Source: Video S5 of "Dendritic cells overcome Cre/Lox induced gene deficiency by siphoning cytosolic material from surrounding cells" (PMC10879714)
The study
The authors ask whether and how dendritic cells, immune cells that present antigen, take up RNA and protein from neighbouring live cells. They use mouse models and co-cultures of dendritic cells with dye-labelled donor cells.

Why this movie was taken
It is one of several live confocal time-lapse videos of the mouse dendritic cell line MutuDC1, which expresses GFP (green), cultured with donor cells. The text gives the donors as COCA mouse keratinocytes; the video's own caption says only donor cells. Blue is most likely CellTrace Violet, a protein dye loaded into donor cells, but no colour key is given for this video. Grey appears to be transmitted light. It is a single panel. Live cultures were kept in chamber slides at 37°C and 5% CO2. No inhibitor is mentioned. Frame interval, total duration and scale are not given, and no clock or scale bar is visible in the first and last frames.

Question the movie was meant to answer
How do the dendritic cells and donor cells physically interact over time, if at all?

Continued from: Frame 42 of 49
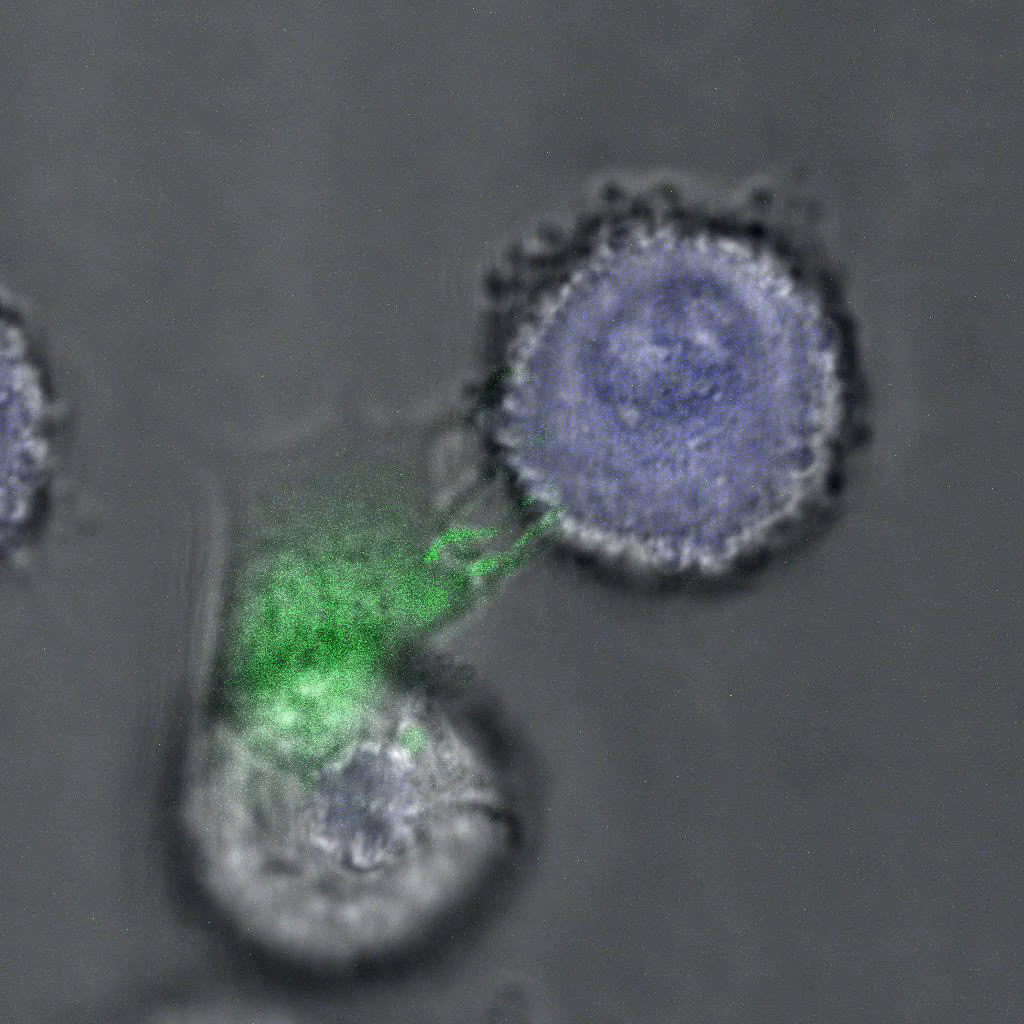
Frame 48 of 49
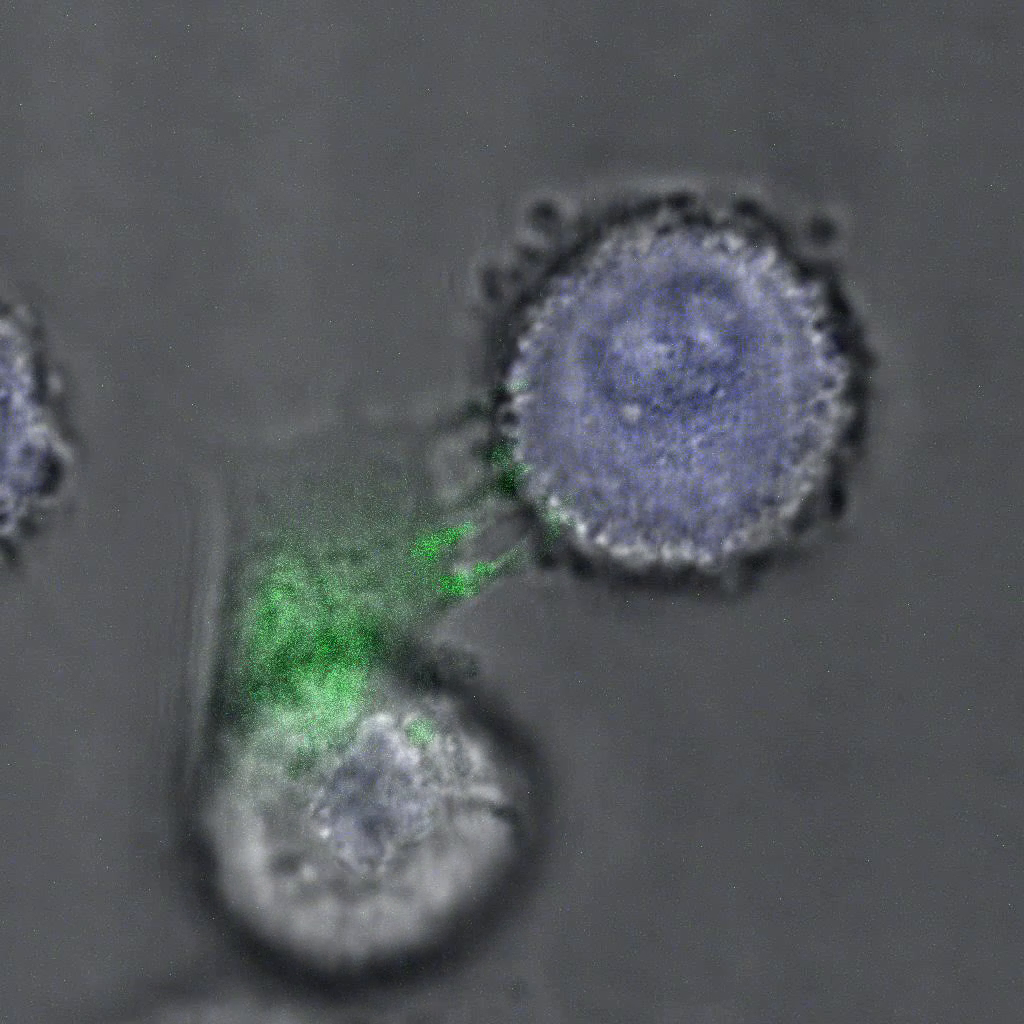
The dendritic cell is still holding the donor, now by two prongs after the loop opened. The oblique prong straightens toward the rim early in the interval, and its GFP gathers into an elongated patch beside a second patch on the lower one. The shoulder that had just absorbed the swelling loses about a third of its GFP relative to the rest of the body over the second half, so both patches look nearly cut off. The prongs gain none of what the shoulder loses, so cytoplasm is probably settling back into the body behind attached prongs, but a focal shift could also dim the shoulder.

More GFP collects at the donor's upper rim, where thin membrane still bridges the gap, while the tip of the lower prong fades before the rim. The donor stays round and dyed, its fringe sorting into distinct rounded blebs, and no dye enters the processes.

The dyed patch broadens toward the dendritic cell as the overlapping GFP recedes, which suits a second donor rising into focus. The movie therefore shows prolonged, constantly remodelled contact with an apparently intact cell; transfer is not demonstrated.

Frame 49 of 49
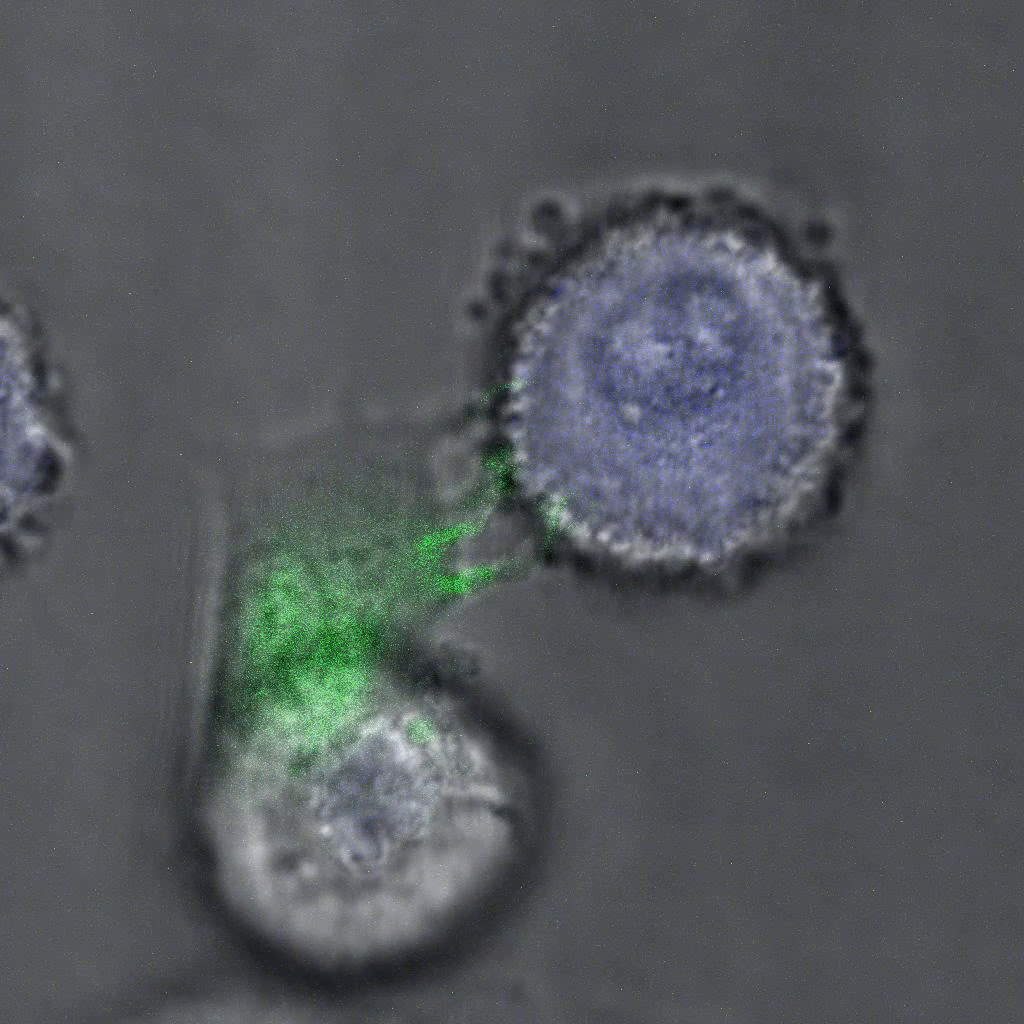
The dendritic cell ends the movie still attached to the donor, its contacts changing only slightly over this single step. The two GFP-filled patches now nearly meet at their bases, so the prongs probably share one root that had been too thin or out of focus. Cytoplasm may be refilling that root, but one frame cannot separate flow from a small focal shift.

GFP fades toward the tip of the lower prong while thin membrane continues to the donor. At the rim itself GFP brightens a little, both at the upper contact and in a short strand on the lower rim that has no clear GFP-filled link to the prong. This suggests that membrane links can outlast visible cytoplasmic filling.

The donor remains round and evenly dyed, with blebs still shifting along its fringe, and no dye enters the fork. The overall answer stands: the dendritic cell maintains and continually remodels contact through fine processes, without visible engulfment or demonstrated transfer.

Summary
The MutuDC1 dendritic cell keeps its body apart from the dyed donor and engages it through fine, changing processes. With no clock, times are frame numbers. About four GFP-filled processes span the gap at frame 1. They give way to one dominant arm by frame 7, a fan by frame 13 and a stout fork by frame 19. The arm thins by frame 25, and a GFP-rich swelling lies along it at frame 31. One lower tip stays at nearly the same spot from about frame 6 to 38, overlying the donor by about a tenth of its diameter, then withdraws by frame 40. Shorter processes loop at frame 42 and form a fork at frame 49. Adhesion combined with actin turnover probably explains this, though neither was labelled. The donor stays round, does not shrink, and creeps 6–7% of its diameter away from the dendritic cell, so no net pull is seen. Donor dye and GFP both fade to less than half; all cells checked in a companion movie fade too, including a donor with no visible dendritic contact, so this is mostly bleaching. A second rounded body, probably another donor, slides past the dendritic cell's far end and gains a dyed patch.

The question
The movie answers partly. This dendritic cell maintains prolonged contact with an apparently intact donor through thin, remodelled processes; frames 1, 13, 31, 42 and 49 show this clearly. Whole-cell engulfment does not occur, and I see no bite. Long-lasting adhesive contact has been proposed to let dendritic cells draw cytosol from live neighbours (PMC9647004), and this contact would suit that. The optical view cannot show whether process tips touch, indent or penetrate the donor, nor whether thin links persist when GFP fades. No dye visibly travels through the processes, and none builds up in the dendritic cell's body, so transfer is not demonstrated, though small amounts could go undetected. The dyed patch at the far end, visible from about frame 16, more likely belongs to a second donor. One dendritic cell cannot show how common this behaviour is.

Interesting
1. GFP-rich bulges move inward along the arm, toward the body: the lobe (frames 10–19), a swelling (17–28) and a second swelling that arises in the outer arm (29–42). Retrograde actin flow or myosin contraction could draw them back while the tip holds. I am fairly sure of the direction, less of the cause, because focus may shift. Fast volumetric imaging with membrane and F-actin reporters, with and without myosin II inhibition, would test it.

2. A dyed knob sits at the donor's rim between the upper processes at frame 1, another at frame 34, and rounded blebs rearrange later. Blebs could offer donor material for capture, but the edge donor also bears a dyed knob without visible dendritic contact, so contact need not induce them. Confidence in a capture role is low. Tracking dyed blebs in three dimensions, with a viability dye and donor-only controls, would help.

3. A GFP-positive sphere stays almost fixed beside the dendritic cell while the second body slides across its position by about 0.4 donor diameters; which lies above cannot be told. It could be a substrate-attached fragment or a bead on a thin process. I am confident it persists, unsure of its identity. Membrane labelling and photobleaching the sphere would test continuity.

